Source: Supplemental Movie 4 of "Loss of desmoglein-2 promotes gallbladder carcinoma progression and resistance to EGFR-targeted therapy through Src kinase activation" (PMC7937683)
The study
The authors lower the desmosomal cadherin Dsg2 with a lentiviral shRNA in two human gallbladder carcinoma lines, SNU308 and JCRB1033, and compare these cells (shDsg2) with non-targeting controls (shCtrl) in growth, movement and signalling assays.

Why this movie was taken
It is one of four movies of the collective migration assay. Cells were grown for 24 h on each side of a culture insert in a 35-mm dish; the insert was removed to leave a cell-free gap, and the cells were filmed live at 37 °C and 5% CO2 with a 20x objective. The caption names neither line nor shRNA; four movies fit two lines by two shRNAs, and by order this is probably JCRB1033 shDsg2, but that is unsure. Single panel, grey transmitted-light image, no fluorescent marker, label, clock or scale bar. The paper states a 12 h recording; the interval is given as 5 min in one place and 15 min in another, so it is uncertain for these 73 frames.

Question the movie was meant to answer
How do cells at the edge of the gap move over the recording, and how far?

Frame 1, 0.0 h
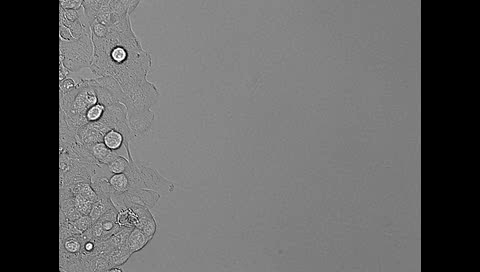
These gallbladder carcinoma cells form an epithelial sheet that has just gained a free edge with the insert's removal. In other epithelia, edge cells respond to open space by polymerising branched actin into flat lamellipodia, gripping the substrate through integrins and pulling with actomyosin, while adherens junctions and desmosomes transmit that pull to the cells behind. Dsg2 belongs to the desmosomes, where plakoglobin, plakophilin and desmoplakin link it to keratin filaments; it can also influence growth-factor and Src signalling. Lowering it could therefore change cohesion, motility or both, and the assay tests how the edge advances. This is probably a knockdown movie, but one unlabelled frame cannot show Dsg2 level.

The margin is already uneven and partly spread. Several edge cells hold broad, very thin lamellae over the bare substrate, and one extends a tapered protrusion well ahead of its neighbours. Further along, a compact group keeps a smooth, convex border, suggesting tension along its edge and little protrusion there. The cells still touch in a mostly continuous sheet. Several rounded, refractile cells sit on or within it, and could be mitotic, poorly attached or dying. Only one margin is in view, and no cell has entered the open gap alone.

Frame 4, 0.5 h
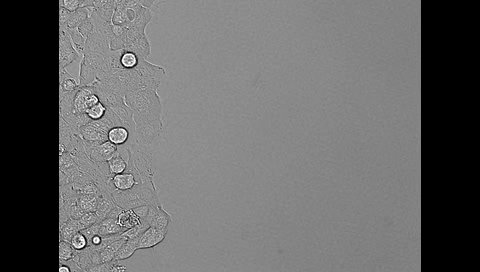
The whole margin is moving into the gap as a connected sheet, and edge cells are extending and withdrawing protrusions as it goes. Near the upper rounded cell, the front pushes out a new pointed lamella. In contrast, the long tapered protrusion lower down has pulled back, and thin lamellae now fill the neighbouring notch, so the front is straighter there. This probably reflects lost adhesion and actomyosin retraction at one site while Rac- and Arp2/3-driven actin assembly continues beside it.

I need to revise my reading of the compact group: its smooth border did not mean it was static, since it moved forward with its cells still in contact and formed a pointed front corner. Pull from neighbours or lamellae too thin to see could both drive this.

Behind the edge, a small opening changes shape and becomes bordered by taut-looking cell margins, suggesting local tension. The upper rounded cell travels forward with the sheet; none of the rounded cells visibly divides. No cell has detached into the gap.

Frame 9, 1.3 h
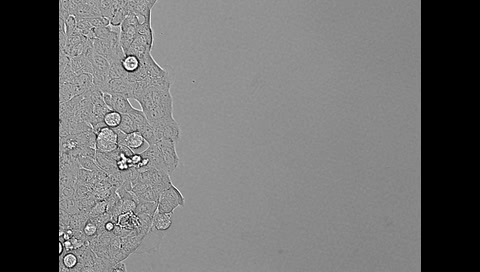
The sheet keeps advancing as a connected unit while rounded cells within it change quickly. Its middle edge cells gain the most ground, whereas the upper margin ends only slightly forward: a pointed protrusion there extended and then withdrew, leaving smooth concave arcs that suggest contractile tension, probably from actomyosin. The lower group reshapes rather than simply advancing. Its convex flank pulls back, and its leading cells become compact, one rounding at the margin but staying attached, as a very thin lamella appears below.

Behind the front, a rounded cell that had elongated splits at 0.7 h into two blebbing bodies side by side; one soon fades into the sheet, the other shrinks to a pale remnant, and no debris is left. This is probably a division, since blebs at the poles are normal in dividing cultured cells (PMC8065111). A second rounded cell breaks into a chain of bright blebs at 1.3 h, which could be division or apoptosis. Fragments deeper in the sheet better suit death, but no death or chromatin marker is present. Small openings persist or reshape nearby, possibly where rounding cells or stretching loosen contacts. Without a control, none of this can be attributed to Dsg2 loss.

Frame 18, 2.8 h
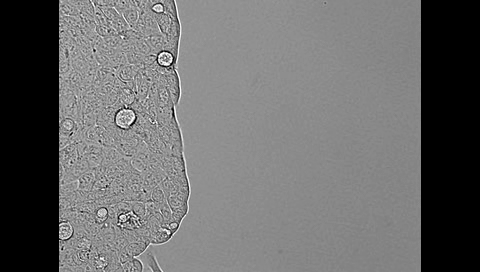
The sheet is evening out its front: the lagging upper margin catches up, mostly in the first half hour, while the middle gains little. The ragged edge becomes a smooth, gently bowed border with a bright rim, and the thin lamellae are hard to see. The edge cells have probably thickened and joined their actomyosin into a shared contractile cable, although focus also affects rim brightness.

The lower edge cell that had rounded probably divides without leaving the border. It becomes two blebbing masses at 1.5 h, blebs along its whole length at 1.7 h, and is two smooth bodies at 1.8 h that flatten into a continuous edge by 2.2 h; a dying cell would not be expected to respread. In the sheet, the bleb chain likewise gives way to a small smooth body that fades among its neighbours, while another rounded cell shrinks, sheds vesicles and disappears, which looks more like death. One more rounded cell flattens and fades into the sheet. Its large neighbour shows a bright band like a metaphase plate at 1.8–2.2 h but stays round and does not divide, so mitotic arrest or delayed death remains possible.

The lens-shaped opening narrows to a slit and closes, showing that the cells can still seal local gaps. A slender process now appears beyond the lower margin, but its cell of origin is out of view.

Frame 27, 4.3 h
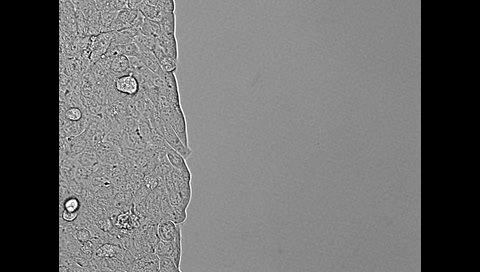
The sheet now fills its lowest indentation rather than pushing the whole front forward. The slender process beyond the lower margin swings upright and joins the border within the first hour, and cells behind it close the notch. It was therefore probably the leading side of edge cells moving along the margin. Elsewhere the middle gains modestly and the upper edge gains nothing. One middle edge cell stretches obliquely into a thin, pointed tip that interrupts the smooth rim, probably a local lamella escaping contractile restraint.

A rounded cell deep in the sheet probably divides: a line like a metaphase plate crosses it at 3.7–3.8 h, it separates at 4.0 h into two blebbing bodies joined by a bridge, and a rounded pair lies there at the end. Without a chromatin marker, apoptotic breakup is not excluded.

The rounded cell at the upper margin flattens into the edge without visibly dividing. The large one stays rounded, blebs slightly and travels about one and a half of its own diameters along the sheet, parallel to the margin, while a fragment cluster lower down stays in place. It may lie on top, weakly attached.

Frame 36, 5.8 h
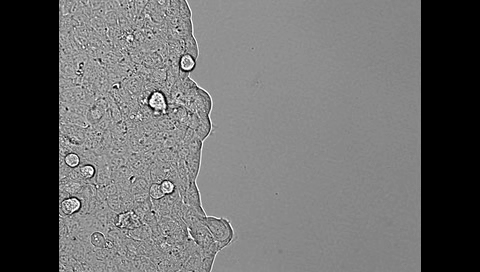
The sheet resumes advancing and its smooth front breaks into lobes. The lower edge cells lead: the large oval cell from the filled notch and its neighbour bulge outward from 4.7 h, then fastest after 5.0 h. A second lobe follows higher up, while the stretch between them hardly advances. Edge tension has probably given way locally, letting these cells act as leaders, though traction was not measured. The lobe cells stay attached, but a bright slit opens just behind them, suggesting that their pull strains contacts.

The upper margin gains mainly after 5.0 h. Its flattened rounded cell rounds up again beside a notch, so that spreading was temporary. Behind the front, another cell is round with a bright line across it at 5.0 h and is a touching pair by 5.7 h. The line resembles a metaphase plate, so division is likely, although the pair's unequal refractility leaves a large bleb possible.

The large rounded cell rides forward and blebs more strongly, favouring injury or death over simple mitotic arrest. The lower fragment cluster stays put as the sheet moves.

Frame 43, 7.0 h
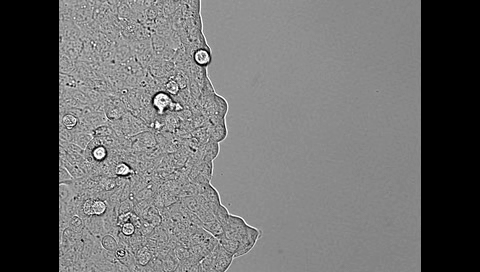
The sheet now advances along its whole visible edge, still led by the lower lobe. The lobe's cells gain almost twice as much ground as the upper margin, and a pointed corner forms at their front. The stretch between the lobes, nearly stalled at first, moves mainly after 6.3 h. Pull from both lobes has probably been passed through cell contacts, although its own lamellae could contribute. The bright seam behind the lower lobe travels with it without detaching, so contacts there hold under apparent strain.

The unequal pair flattens into the sheet by 6.0 h, favouring division over a large bleb. Another cell, near the large refractile one, is round by 6.7 h and appears as two bodies at 7.0 h, probably another division.

The large refractile cell now lags, shedding fragments, whereas two deep rounded cells travel farther than most of the edge. They may be loosely attached, so rounded cells are poor tracers of sheet movement.

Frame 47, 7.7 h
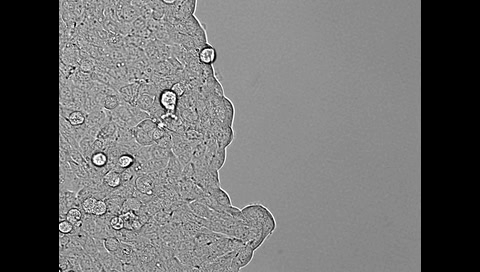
The sheet keeps advancing in lobes, and the lower lobe becomes a stronger leader. Its pointed corner rounds by 7.2 h into a broad, club-like front, which gains most of its ground after 7.3 h and moves over twice as far as the middle lobe. The adhesive front has probably spread across a wider arc, while the sharp notch on its upper flank may be where edge tension persists. The bright seam behind it fades, and cell borders there now run lengthwise toward the leaders, so followers are probably stretching and closing the strained contact. The uppermost margin instead pulls back after 7.3 h, so the whole-edge advance did not last.

The two bodies near the large refractile cell separate clearly, then one flattens while the other stays round, strengthening the case for division. Other cells behind the front round up from 7.3 h, perhaps entering mitosis. The large refractile cell keeps trailing fragments but now moves about as far as the middle edge, so its lag was temporary.

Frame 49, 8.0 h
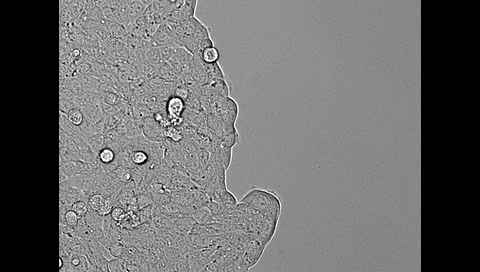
The sheet keeps advancing, but its lower leader lobe now widens more than it pulls ahead. Its tip gains about as much as the middle edge, while its front swells along the margin toward the upper cells and its lower flank fills out into one smooth arc. The lobe's cells have probably spread their adhesive front sideways. The stretch between the lobes gains at least as much ground as the tip, as expected if followers are being drawn forward, though its own protrusion could also explain this. The notch narrows to a sharp cleft but stays open.

Behind the front, the large refractile cell moves forward with its fragments, and a small rounded body beside it becomes irregular and granular after 7.8 h, possibly a second dying cell. One rounded cell deeper in loses its outline, leaving small bright specks, and another fades into the sheet. Neither forms a visible pair, which weakens my suggestion that they were entering mitosis. The lower fragment cluster still stays in place.

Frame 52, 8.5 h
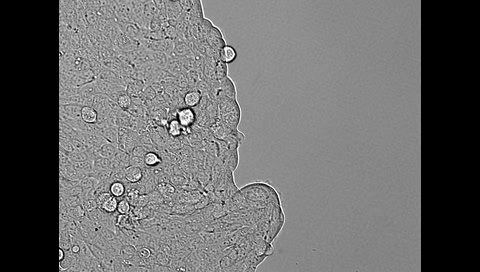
The front is now evening out, because the lagging stretches gain more ground than the leaders. The upper margin advances several times farther than either lobe tip, reversing its earlier pullback, and the stretch between the lobes also outpaces them. The cleft beside the lower lobe becomes much shallower as the borders on either side meet. Followers have probably been pulled in while adhesion or a contractile edge closes the cleft from its base, though their own lamellae could contribute. A small rounded bulge forms on the lobe's lower flank by 8.5 h.

The rounded cell at the upper margin shifts from just inside the border to mostly beyond it, still touching, so it may sit on top of the edge. Deeper in, a refractile cell vanishes from its place after 8.3 h and a similar one appears well away, near the fragment cluster. It was probably loose and relocated. Beside the large refractile cell, the fragments and granular body gather into a compact clump, while a pale neighbour rounds up, fitting mitotic entry or early death.

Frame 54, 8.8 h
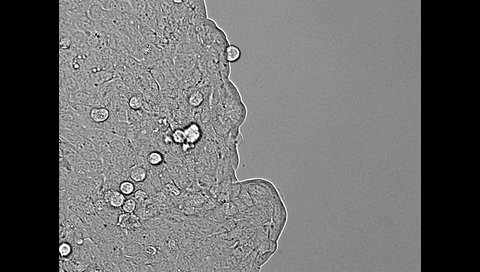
The catch-up between the lobes does not last: the stretch there nearly stalls, while the middle lobe's tip gains about twice as much ground as the lower lobe's. The lower lobe again spreads sideways. Its upper flank pushes along the margin, mostly after 8.7 h, so its border with the stalled cells becomes a sharp corner. The rounded bulge on its lower flank is absorbed into a smooth arc. Adhesive spreading has probably shifted locally, with edge tension holding the stalled cells, though neither was measured.

Many cells behind the front move forward as far as the edge, so the advance involves the sheet's depth, and cells may be crowding behind the stall.

The large refractile cell slides with its granular partner roughly parallel to the margin and becomes blebbed, leaving fragments behind, while the pale rounded neighbour simply moves forward. This strengthens the reading of weakly attached, dying cells. A bright rounded cell nearby loses its short pointed tail after 8.7 h, perhaps releasing an attachment.

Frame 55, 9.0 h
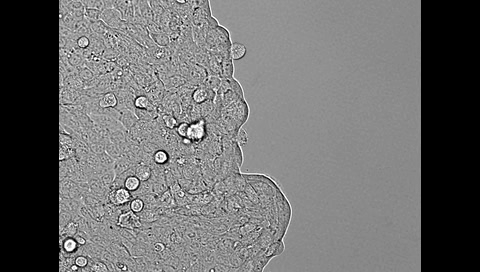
The sheet advances along its whole visible edge, and the balance between the lobes shifts again. The cells between them resume moving, gaining about as much as the lower tip and roughly twice as much as the middle tip. Their stall was therefore temporary, probably ending as neighbour pull or their own traction overcame edge resistance. The lower lobe also keeps spreading along its upper flank, so the sharp corner persists, and a small bulge re-forms on its lower flank.

Many rounded cells deeper in move at least as far as the edge, while the angular, granular body among them hardly shifts, so this is not whole-field drift. One deep rounded cell travels especially far and becomes irregular. Another, in the rounded group, roughens and separates from its smaller neighbour, possibly early blebbing; no division is clear.

The large refractile cell becomes more ragged as it moves with its granular partner, supporting progressive injury. The rounded cell at the upper margin loses refractility while remaining attached, perhaps through settling or membrane damage, although focus could contribute.

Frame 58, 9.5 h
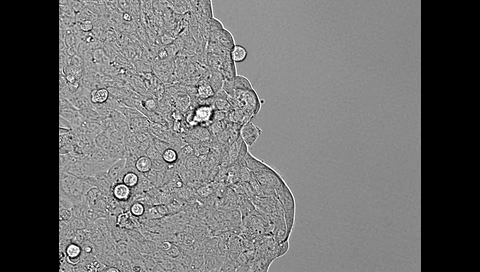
The middle lobe now advances fastest: its tip gains over three times as much ground as the lower tip, mostly after 9.3 h, although the lower lobe stays well ahead. The lower lobe mainly spreads along its upper flank, so its persistent sharp corner with the cells between the lobes opens into an oblique slope. Adhesive spreading has probably overcome the edge tension that held this corner, though contraction or pull by the neighbouring cells could contribute. The upper margin gains little.

In the hollow below the middle lobe, a granular body enlarges beyond the bright rim and becomes angular. It may be a thin cell emerging over the edge or a dying one; it still touches the sheet.

Deeper in, the small body near the large refractile cell breaks into scattered fragments, consistent with death. I must soften two earlier suggestions of injury: the upper-margin cell becomes refractile again by 9.5 h, favouring a height or focus change, and the roughened cell in the rounded group becomes smooth and round, arguing against committed death.

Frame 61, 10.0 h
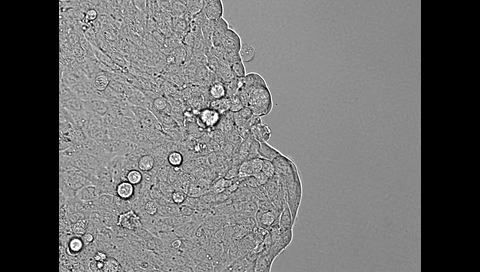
The sheet advances along most of its edge, and the hollow between the lobes fills fastest, while the lowest margin barely moves. The border in the hollow gains more than either tip, and the lower lobe's upper slope moves out, so followers are probably being pulled in while adding traction of their own. The middle tip moves mostly before 9.8 h and the lower tip mainly after 9.7 h, so bursts of advance again shift between the lobes, with the lower one still ahead. The upper margin, slow before, now keeps pace.

Behind the lower lobe, a file of swollen-looking cells becomes sharply outlined from 9.8 h, ending in a large oval cell near the front. Crowded followers may be thickening or sliding against neighbours, though focus could contribute.

The angular body in the hollow rounds and roughens as the advancing border draws level with it. This favours a stressed or dying cell over a spreading one. The upper-margin cell turns pale after 9.7 h while other rounded cells stay bright, reviving membrane damage as a possibility. A neighbour of the large refractile cell rounds up by 9.8 h, perhaps entering mitosis; no division is visible.

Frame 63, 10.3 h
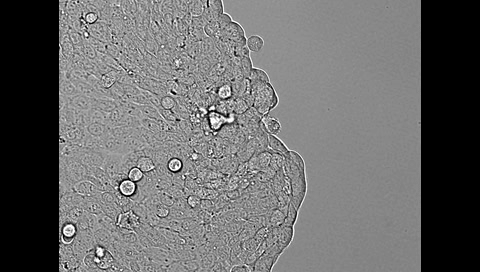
The sheet advances along most of its visible edge, with the middle lobe outpacing the lower lobe, mostly after 10.2 h. The middle lobe's round front becomes a blunt point, suggesting more localised protrusion or pull. The cells between the lobes also move out, but a sharp corner re-forms where they meet the lower lobe, and a bright seam reappears behind its leading cells. Strain has probably returned to that contact. The file of swollen cells loses its sharp outline, so that crowding or thickening was temporary, unless focus changed.

In the hollow, the granular body becomes round and projects beyond the border on a narrow contact, probably being extruded. The rounded cell at the upper margin shifts outward and along the edge until it barely touches, consistent with weak attachment; its sharper outline weakens the case for membrane damage.

The large refractile cell turns triangular and extends a thick process toward the front. Together with its shed fragments, this suggests shape change during injury or traction on neighbours. Deeper in, two pale rounded cells lengthen or gain a point, probably respreading; neither clearly divides.

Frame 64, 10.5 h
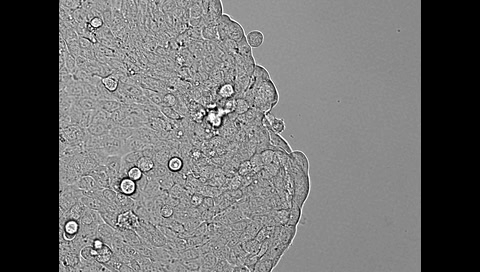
The lower lobe, still farthest ahead, again advances faster: its front and lower flank move out while the middle tip stalls. The middle lobe's burst was therefore brief. The cells between the lobes edge outward, but the sharp corner persists. A crease now runs across the lower lobe's leading region, and the seam behind it lengthens and looks beaded without opening, so its contacts probably remain strained but intact.

In the hollow, the granular body shrinks into a small, rough knob that still touches the border, strengthening the case for death with extrusion. The upper-margin rounded cell slips farther along the edge without entering the gap, supporting weak attachment.

The large refractile cell loses its triangular outline and becomes a branched cluster of bright lobes, so the thick process was probably part of its breakup rather than traction. Deeper in, one of the two cells I thought was respreading instead becomes compact and refractile with a thin tail, suggesting that it is retracting.

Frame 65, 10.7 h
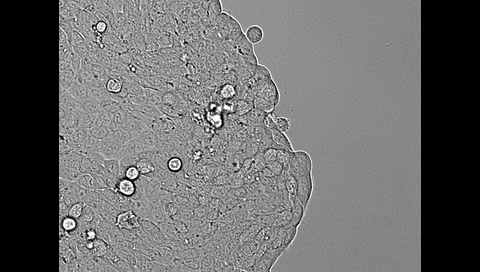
The sheet creeps outward only a little, with the lower lobe gaining slightly more than the middle lobe, whose tip remains nearly stalled, and the lowest margin holding or pulling back slightly. The lower lobe's crease smooths, and its beaded seam rounds into an outlined, granular body between cells. I should soften the reading of strain there: the beads may have belonged partly to a compressed or dying cell. Swollen cells behind the lobe are sharply outlined again, so crowding or thickening probably recurs, unless focus changed.

In the hollow, the rough knob moves outward with the border and sits on a narrower contact, supporting extrusion. The upper-margin rounded cell again slips along the edge.

The large refractile cluster separates into rounder lobes, continuing its breakup. Deeper in, the thin-tailed cell loses its tail and rounds, confirming retraction. A granular oval cell emerges beside another bright cell, while a pale member of the rounded group tapers and blebs; neither visibly divides.

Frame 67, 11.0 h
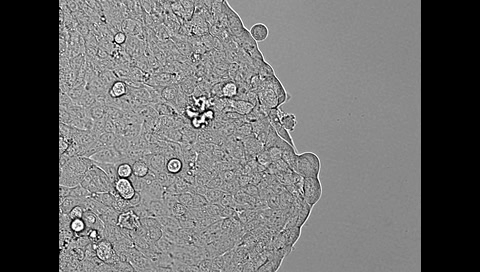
The sheet resumes a coordinated advance: both lobe tips gain about equally, the middle one mostly after 10.8 h, and the upper and lowest margins also move out. The middle tip's stall was therefore temporary. The border between the lobes gains less, so the sharp corner persists.

The lower lobe's smooth front splits after 10.8 h into two rounded bulges, probably neighbouring leader cells each swelling outward while tension or adhesion holds their shared contact back. The granular body behind them gives way to a bright, irregular seam, consistent with renewed strain or remnants of a compressed cell; no cell separates. The middle lobe sharpens into a point again.

The hollow's knob becomes more ragged, supporting death and extrusion. The large refractile cluster breaks into finer lobes and shifts rearward as the sheet advances, so it is probably loose on top. Deeper in, the pale blebbing cell rounds up smoothly, weakening any reading of death, while its large bright neighbour elongates without visibly dividing.

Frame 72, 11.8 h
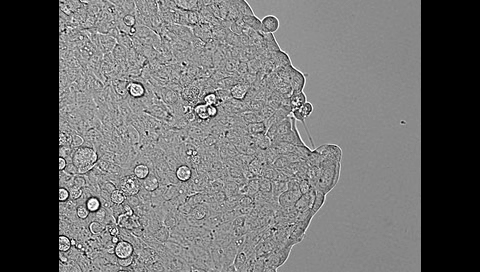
The sheet ends the interval still advancing as a connected front, though unevenly: the upper margin and both lobes gain similar ground, fastest after 11.7 h, while the lowest margin holds. Deep rounded cells also shift forward in that last step while the fixed fragment cluster does not, so the sheet's depth moves with its edge rather than the whole field shifting. The lower lobe's two bulges merge by 11.3 h into one broad front, so its leaders probably re-aligned their adhesion. The middle lobe's point blunts.

The hollow's dying cell lies along the border as a string of vesicles by 11.3 h, blebs, then forms two vesicular bodies. I should qualify extrusion: the advancing edge overtakes it without releasing it. A thin strand spans the hollow to the lower lobe's corner, probably a stretched tether or retraction fibre.

The large refractile cluster consolidates into smooth spheres, fitting late death. Deeper in, the elongated bright cell turns granular and shrinks beside a smaller body; breakup or unequal division are both possible. No living cell visibly migrates into the gap alone.

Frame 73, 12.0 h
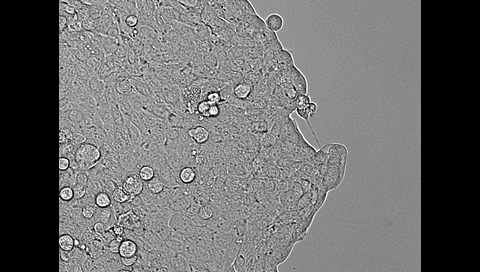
The sheet ends the recording still advancing as a connected front, with the lower lobe still farthest ahead. Its tip gains about half as much ground again as the middle tip, so the lobe lengthens into a club with a sharper notch below. Local protrusion has probably outpaced followers whose contacts still hold. The lowest margin barely moves.

The hollow's two vesicular bodies draw together and project farther beyond the border, still tethered by the strand. This revives slow extrusion as a reading, since the edge is no longer overtaking them. The upper-margin rounded cell barely touches the sheet.

Deeper in, a bright cell with a small bud disappears and a similar budded cell appears well away, probably a loose cell relocating, though fresh rounding is possible. Another bright cell also travels farther than its neighbours.

Over 12 h, the cells advance in bursts that shift along the front, without visible single-cell escape. Absolute distance, and any role for Dsg2, need a scale and the matched control.

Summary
These gallbladder carcinoma cells advance into the gap as a cohesive epithelial sheet. Probably, front cells pull on the substrate while cell junctions carry that pull backward, but this movie measures neither force nor junctions. At 0.0 h the margin was ragged, with thin lamellae. By 2.8 h it had become smooth and bright-rimmed, perhaps through shared actomyosin tension, and it nearly paused until about 4.5 h. From 4.7 h lower edge cells bulged into a leader lobe, followed by a second lobe higher up. Until 12.0 h, bursts of advance shifted between the lobes and the cells between them, but the lower lobe stayed farthest ahead from 5.8 h on. Cells deep in the sheet also moved forward, while a fragment cluster stayed fixed, so field drift cannot explain the advance. Several rounded cells probably divided (0.7, 1.5–1.8, 4.0, 5.7 and 7.0 h), the first three with strong blebbing that can be mistaken for death; the second did so at the margin and its daughters respread there. Others shed fragments and probably died, notably the large refractile cell, which showed a plate-like band near 2 h, never divided and broke up much later.

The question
The movie answers "how" clearly and "how far" only partly. The edge cells move together and unevenly as a connected front, and no living cell visibly migrates into the gap alone (0.0, 5.8, 8.8, 10.3 and 12.0 h). The margin advances by about 42% of the field's width on average, from about 30% at the uppermost margin to just over 50% at the lower lobe. Average gain is about 14% by 5.8 h and 27% afterwards. The second margin never appears, so closure cannot be judged. Without a scale bar, distance in micrometres is unknown; 73 frames over the stated 12 h imply 10 min per frame, matching neither published interval, so true speed is uncertain. Supplemental Movie 3, which looks like the same line and is probably its control, advances only about 16% of its field. That would fit faster migration after Dsg2 loss, but the identities are inferred and each is one field; labelled, replicated controls are needed.

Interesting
1. *Thick, smooth lobes advance with few visible lamellae.* Pressure from crowded followers may help push the front, or lamellae may be hidden beneath it. The appearance is clear; the mechanism is a guess. Traction-force microscopy, confocal actin imaging and local Rac or myosin inhibition could separate these.

2. *Bright rounded cells become rarer, then more numerous, while the sheet stays continuous.* Counted by their bright outline, about five at the start fall to two to four near 2.5–5 h and reach about ten at the end. The visible sheet also grows, so their density at the end is no higher than at the start. Mitosis, death, weak adhesion or newly arriving crowded regions could contribute. A chromatin reporter, caspase-3/7 dye and a membrane-integrity dye, compared with shCtrl, would help.

3. *A disintegrating cell at the front stays tethered (about 9.0–12.0 h).* It is granular beyond the rim by 9.0 h, rounds by 10.0 h and is vesicular from 11.3 h. Neighbours may extrude it slowly while adhesion or a retraction fibre holds it. Death is likely, extrusion uncertain. Imaging caspase activity, actin and desmosomal proteins together could test whether junctions persist and whether Dsg2 level alters release.

